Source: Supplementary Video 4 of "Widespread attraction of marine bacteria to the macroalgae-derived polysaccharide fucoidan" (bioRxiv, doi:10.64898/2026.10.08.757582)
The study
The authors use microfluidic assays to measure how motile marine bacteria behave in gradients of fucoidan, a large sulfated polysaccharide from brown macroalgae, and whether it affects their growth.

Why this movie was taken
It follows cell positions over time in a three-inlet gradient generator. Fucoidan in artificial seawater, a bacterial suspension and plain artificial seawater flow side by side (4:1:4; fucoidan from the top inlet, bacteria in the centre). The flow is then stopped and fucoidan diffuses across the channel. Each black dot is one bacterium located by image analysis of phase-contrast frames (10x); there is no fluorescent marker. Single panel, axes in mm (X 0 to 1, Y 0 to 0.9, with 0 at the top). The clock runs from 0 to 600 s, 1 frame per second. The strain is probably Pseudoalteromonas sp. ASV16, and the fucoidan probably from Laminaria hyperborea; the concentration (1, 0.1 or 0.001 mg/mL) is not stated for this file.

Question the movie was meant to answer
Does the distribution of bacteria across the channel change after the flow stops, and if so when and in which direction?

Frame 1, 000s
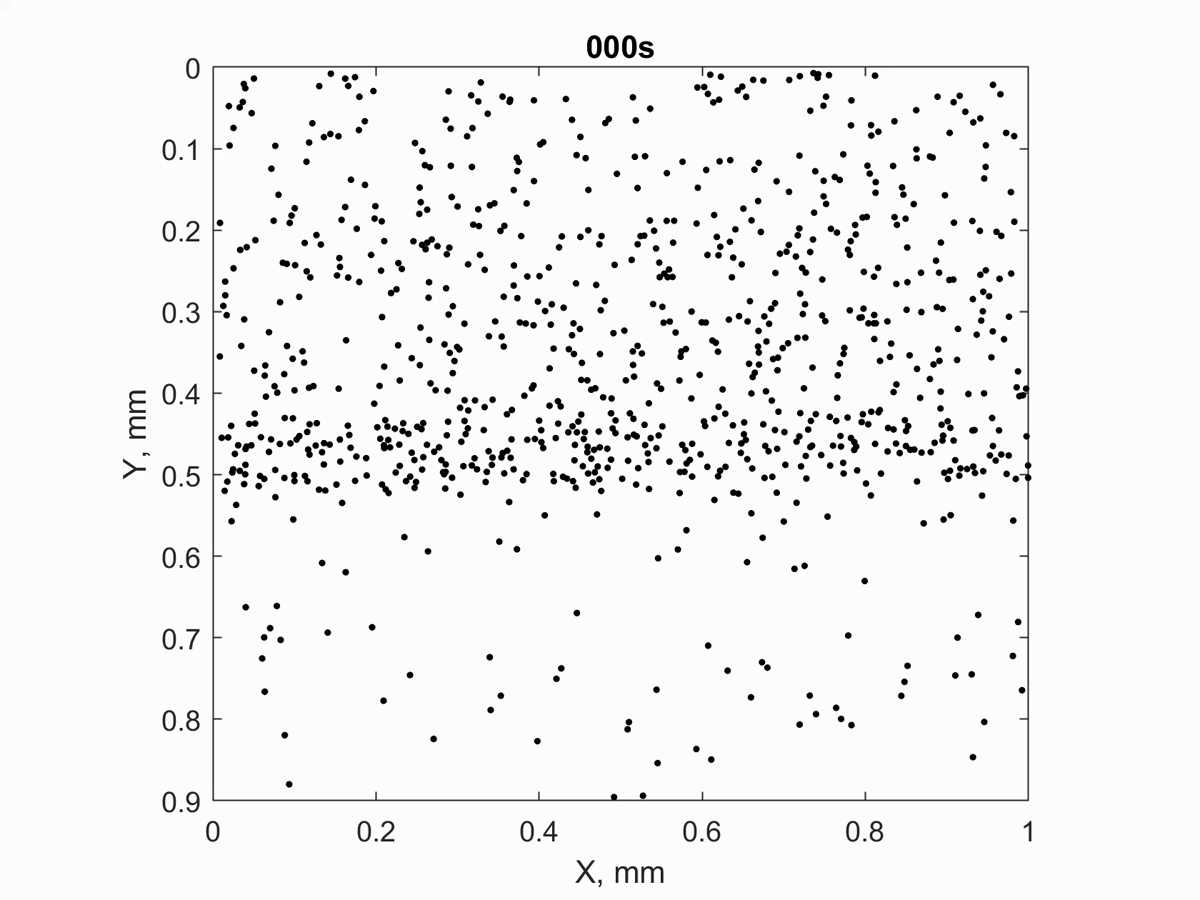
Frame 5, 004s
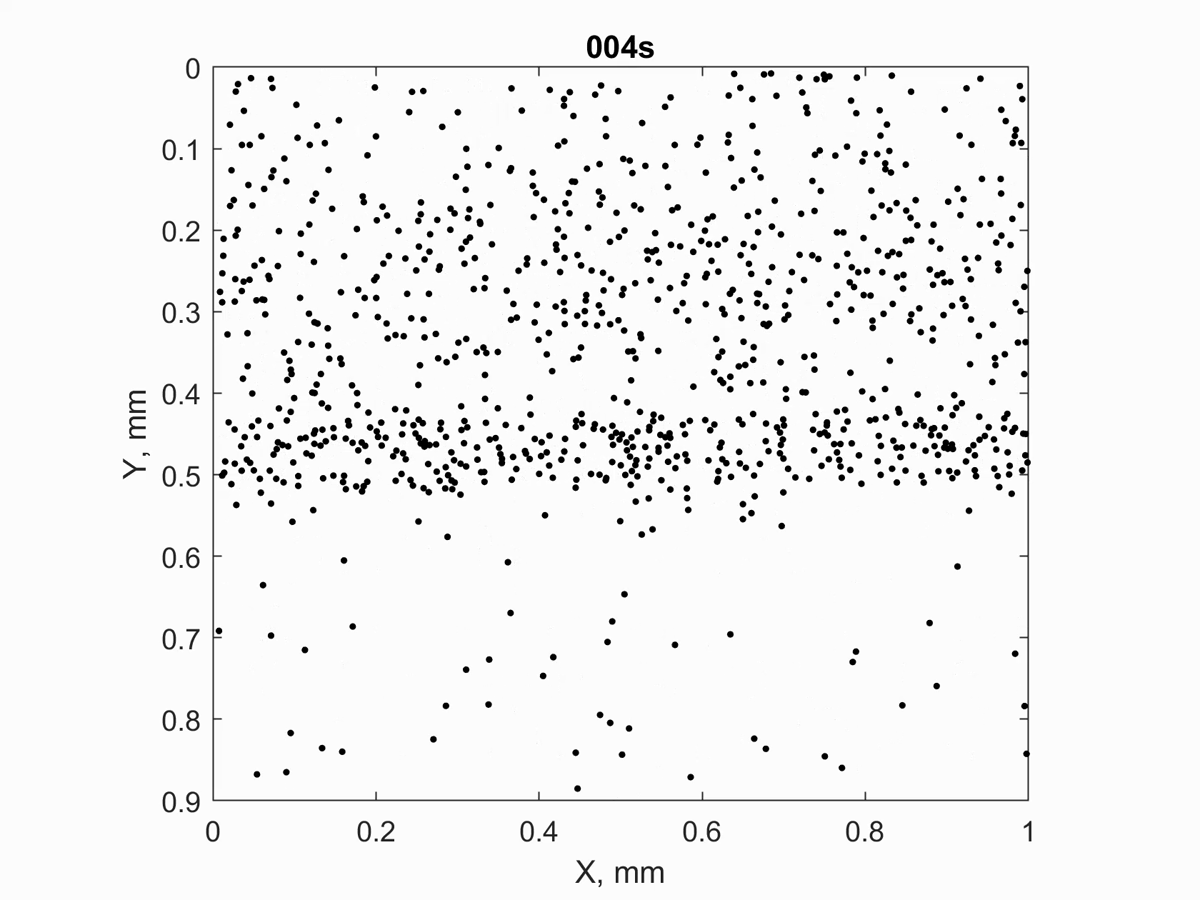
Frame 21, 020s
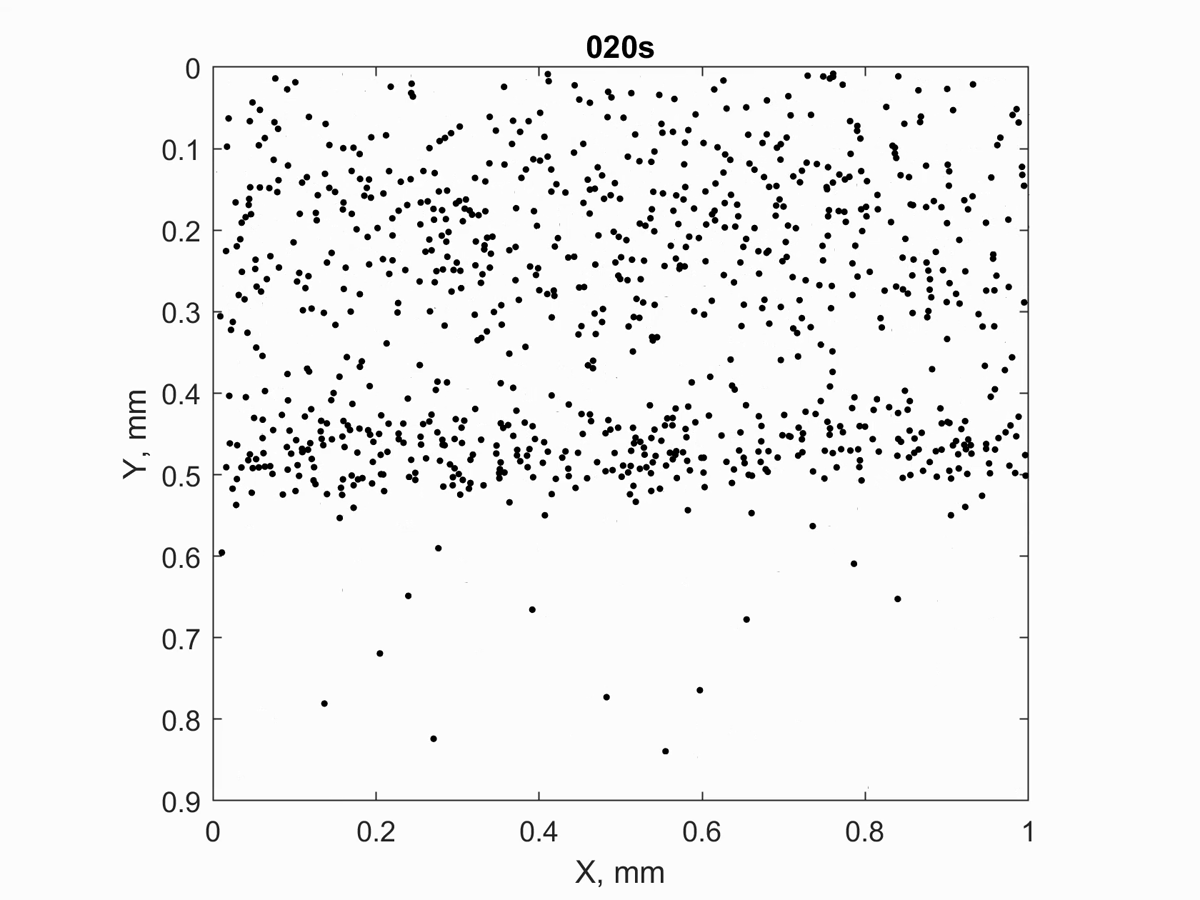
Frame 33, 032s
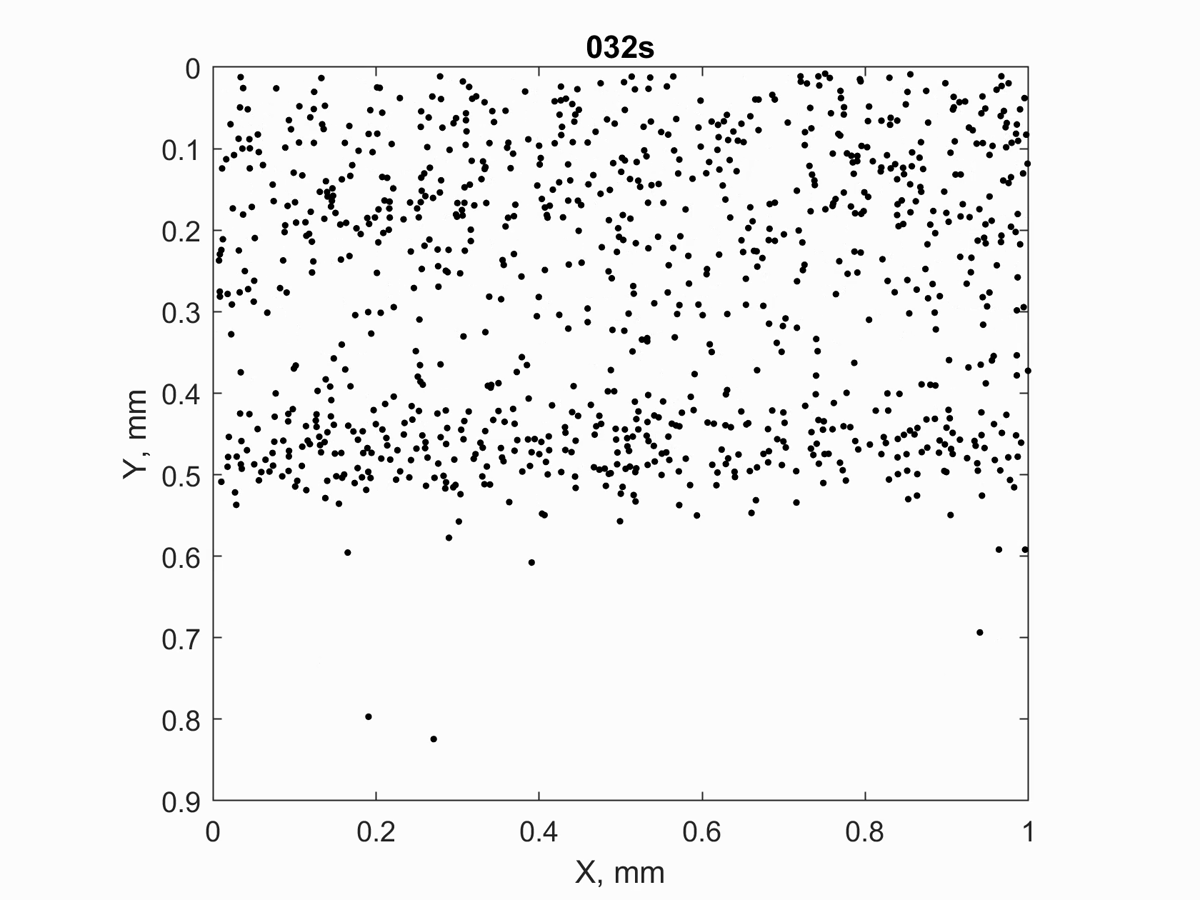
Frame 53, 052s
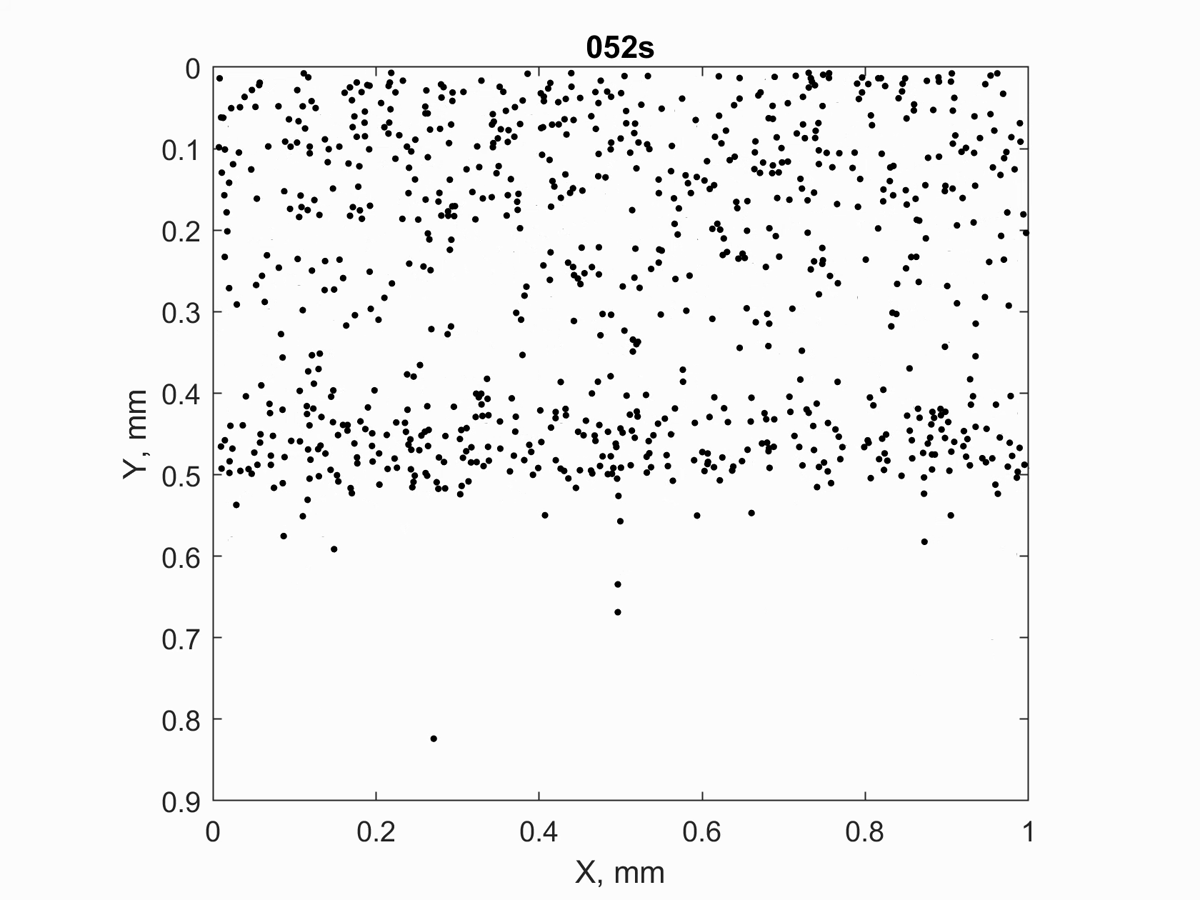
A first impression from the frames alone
Seawater empties before a new fucoidan signal could reach cells near the far wall. Frames: at 4 s many cells lie at 0.82-0.88 mm; by 16-20 s only a few remain beyond 0.75 mm, and by 32 s almost none. Inference: leaving the seawater side from 0.85 mm within 12-28 s needs net cross-channel motion of about 10-20 µm/s, a large fraction of a typical swimming speed and well above the roughly 5 µm/s shift on the fucoidan side. Established diffusion scaling: even a small molecule spreads only about 0.1-0.2 mm in that time, whereas these cells start about 0.4 mm from the fucoidan interface. Chemotaxis to a gradient formed after flow stopped therefore explains the farthest cells poorly. They may follow a gradient left from filling, leave the focal plane, be carried along the channel by dying flow and replaced by empty upstream fluid, or respond to the end of shear.

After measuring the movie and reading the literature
Bacteria empty the seawater before fucoidan arrives
Within about 30 seconds of the flow stopping, nearly all bacteria leave the plain-seawater side of the channel in this movie; dissolved fucoidan could not have reached the farthest of them, but it may not need to, because ordinary fast swimming could carry them to the fucoidan edge where they stay, although no single cell could be followed to prove it.

The seawater side really does empty. Cells beyond 0.55 mm fall from 74 at 0 s to 36 at 8 s, 18 at 16 s and about 10 at 32 s; beyond 0.75 mm, from 29 to 2. Why is not settled: no cell could be followed and I found no fucoidan-free run. By 28-34 s lower side and band have lost about 78 and the fucoidan side gained about 91, but by 50-60 s the total has slipped from 890 to 822, so transfer is supported, not proven.

The first reader is right that fucoidan cannot have signalled to the farthest cells. With the paper's diffusivity the predicted concentration at 0.85 mm after 20 s is effectively zero, and its profiles show none. But the signal need not reach the cells if the cells reach the signal. This strain swims at about 35 um/s in seawater and 50 in fucoidan, enough to cross the stream in around ten seconds. The fucoidan edge already exists at 1 s, so time zero is not the start of the gradient.

Nor do the cells start as a narrow band: in 5 of 5 dot movies they already lie well outside it at 0 s. In Video 5 they first shift towards the far wall (0.6-0.75 mm 151 to 62 in 4 s; 0.75-0.9 mm 97 to 139) and that zone empties later.

Mechanical causes fare badly. Flow moves the band about 50 um in 32 s and loss is even along the channel. In Video 2 the far zone fills instead.

The weak point is rate. A random-swimmer model with a one-way exit follows Video 4 to 40 s in 1 of 8 settings, at 50 um/s with long runs and mostly inward headings; at the published seawater speed 0 of 4 fit, and 0 of 8 follow all of Video 5. Cells hidden between the plot edge at 0.9 mm and the wall may speed the visible drop. Biased swimming towards a fast-diffusing impurity is not excluded.

The repeat is limited: near-complete emptying in 1 of 4 other gradient movies, partial in 2, reversed in 1. The paper plots the event in Fig. S7B, near 1 within half a minute, without the timing point; S10 does not address it. Most likely, at about 0.6, this is fast swimming plus retention at the gradient. Emptying of a far zone does not date the arrival of a signal there.

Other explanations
1. Fucoidan itself sensed at the far wall after flow stop: D is 36-40 um2/s; predicted C/C0 at 0.85 mm is 3e-27 at 20 s, and Fig. 3D and S9 show none there. Probability <0.01.
2. A fast-diffusing co-solute in the fucoidan stock, sensed far away: amino-acid-like 3e-4 of source at 0.85 mm at 20 s, small ion 8e-3. For: the undirected model needs high speed and inward bias, and Video 5 speeds up late. Against: stock is described as AEX-purified and desalted. Directed drift could not be tested. Probability 0.12.
3. Gradient left from filling: one exists at the band edge at 1 s (Fig. 3D) and is part of the main explanation; one reaching 0.85 mm is not seen. Probability 0.05.
4. Dying flow replaces the field with empty fluid: band shift about 50 um in a 1000 um field, loss even along x. Flow within the seawater stream was not measured. Probability 0.03.
5. Cells hidden beside the wall beyond the plot edge or out of focus. For: totals dip (Video 4 890 to 858 by 12-18 s; Video 5 708 to 618) and Video 4 ends at 822 by 50-60 s. Against: upper gain. As main cause 0.12; as a contributor, likely.
6. End of shear: alone it predicts one direction; Video 2 reverses. Probability 0.03.

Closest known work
Nearest: the source preprint 10.64898/2026.10.08.757582 (opened), which plots this event as beta in Fig. S7B. What is left as new is only the comparison of far-wall timing with diffusion.
PMC10700628 (opened, selected passages): chemotaxis of ASV16 and ASV39 to polysaccharides, with cell tracking; passages read concern well-based ISCA assays, not emptying of a stream.
PMC7960630 (opened, selected passages): model of chemotaxis plus speed change in steady and pulsed gradients; faster swimming in attractant gives faster, stronger accumulation. No three-stream geometry in the passages read.
PMC10365836 and PMC6478840 (not opened, abstracts only): multiplexed chemotaxis device; T-maze.
Six searches showed no paper on this timing question by title or opening.

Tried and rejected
Two-frame displacement correlation: dominated by uneven density, no usable drift. Three- and four-frame linking against x-shifted controls (first attempt, a check, returned nothing): 259 three-frame links against 262 by chance at 0-8 s; 25 against 20 four-frame; no evidence on direction either way. The band-displacement measurement does detect static cells and dying flow, but the linker was never shown to recover a known fast swimmer. Models with slow swimmers or short runs were too slow. Earlier I treated the balanced total as settled; it holds to 34 s, not to 60 s. Counts in dense Videos 1, 2 and 6 are approximate because dots merge; Videos 1 and 2 have abnormal counts at 50 s.

